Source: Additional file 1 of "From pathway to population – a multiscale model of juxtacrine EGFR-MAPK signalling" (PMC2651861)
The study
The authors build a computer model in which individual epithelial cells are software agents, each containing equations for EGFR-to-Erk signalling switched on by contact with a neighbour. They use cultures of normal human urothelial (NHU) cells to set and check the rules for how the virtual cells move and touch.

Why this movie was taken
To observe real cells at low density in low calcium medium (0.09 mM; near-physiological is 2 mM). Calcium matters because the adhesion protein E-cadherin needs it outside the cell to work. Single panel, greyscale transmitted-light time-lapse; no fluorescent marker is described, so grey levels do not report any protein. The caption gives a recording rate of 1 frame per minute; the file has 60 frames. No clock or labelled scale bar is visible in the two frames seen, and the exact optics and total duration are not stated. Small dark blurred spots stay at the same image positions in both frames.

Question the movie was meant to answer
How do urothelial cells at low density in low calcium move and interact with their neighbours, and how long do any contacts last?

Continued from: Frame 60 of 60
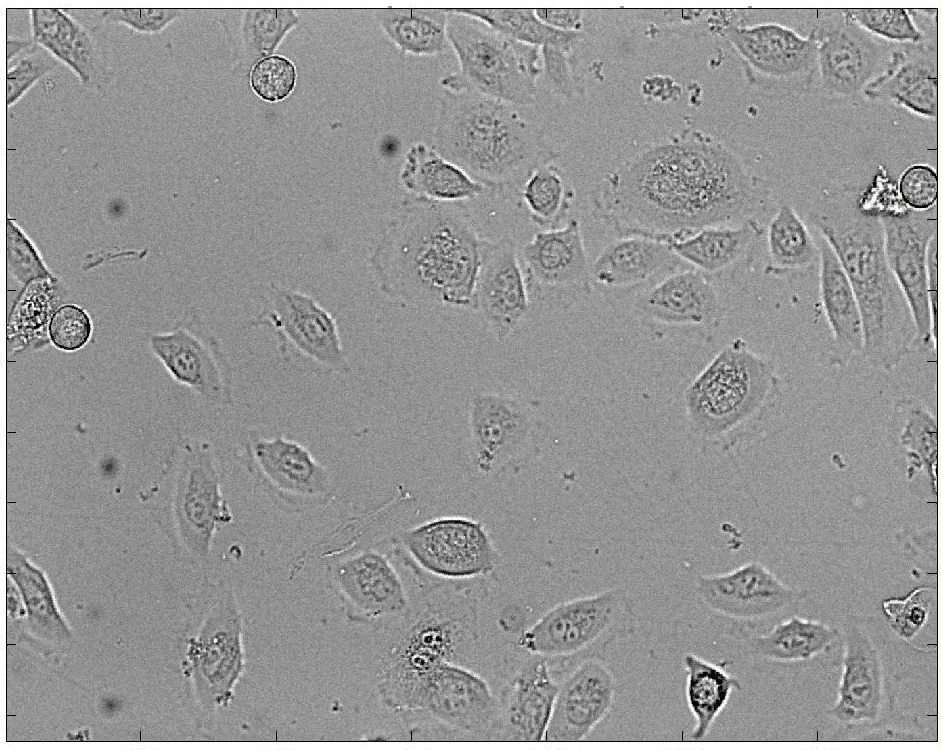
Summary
Normal human urothelial cells behave here as individual crawlers. Their lamellae extend, probably by actin polymerisation, and their tails recoil, probably by myosin contraction and release of integrin grip. In low calcium, E-cadherin should be weak, so traction can plausibly separate neighbours. Cells met, slid past one another and parted from frame 5 onward, and no continuous sheet had formed by frame 60.

Division also created neighbours. One rounded cell cleaved at frames 14–15; its daughters blebbed, then respread separately around frames 33 and 46. A second, at the upper border, split near frame 25, and its daughters flattened at about frames 42–44 and still met at frame 60. A third rounded by frame 15, furrowed at frames 43–45, and its daughters respread while tethered, separating by frame 59. Two further spheres end undivided. One blistered cell (frames 51–54) probably died.

At the stated rate the movie spans about one hour. A rounded phase of nearly thirty frames suits that, but crawling looks fast, so durations are safer in frames.

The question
The movie answers this partly. It shows clearly that contacts form and break, and some re-form, with widely varying lifetimes. The lower-right link seen at frame 15 was gone by frame 18, and the strip's end met the oval cell's lamella only around frames 32–34. The left-hand trio broke up by frame 11. The pair below the oval cell parted by small steps, its centres drawing about three times farther apart between frames 24 and 60, with brief tip contact or near-contact around frame 35. In contrast, the large spread cell of the central cluster and its smaller partner appear together in frames 18, 33, 46 and 60.

Thin lamellae make exact contact times uncertain. Other work on these cells found that stable, calcium-dependent contacts lower EGFR–Erk activity, while soluble-type autocrine ligands drive it in low calcium (PMC2964323), so contact need not be the only trigger. With no high-calcium comparison or Erk reporter, neither calcium dependence nor signalling is shown.

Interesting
1. Some pairs travel together despite low calcium, including the central pair and, near the bottom, the cell with dark-rimmed vacuole-like structures and its neighbour. Residual cadherin, other adhesions or shared guidance could hold them. Persistence is fairly sure, the cause unknown. Test with calcium chelation, E-cadherin blocking and junction staining.

2. Sisters recover and separate differently. The first pair respread about 13 frames apart, the second within a few frames of each other but some 17 frames after cleaving, and the third within about nine frames of furrowing. The third pair broke its bridge about 15 frames after furrowing, while the second still met 35 frames after cleavage. Unequal cortical tension, traction on the bridge or inherited adhesions could explain this. The differences are clear, but only three divisions were followed. Test with myosin, paxillin and midbody reporters across many divisions.

3. The movie's biological clocks disagree. Mitotic rounding fits about a minute per frame, but the third pair separated early for abscission, and cells shift about as far per frame as in the companion dense culture filmed every ten minutes. Sparse cells may simply crawl faster and tear their bridges, or the true interval may be longer than stated. The mismatch is measured, its cause a guess. Test with verified timestamps and a scale bar.

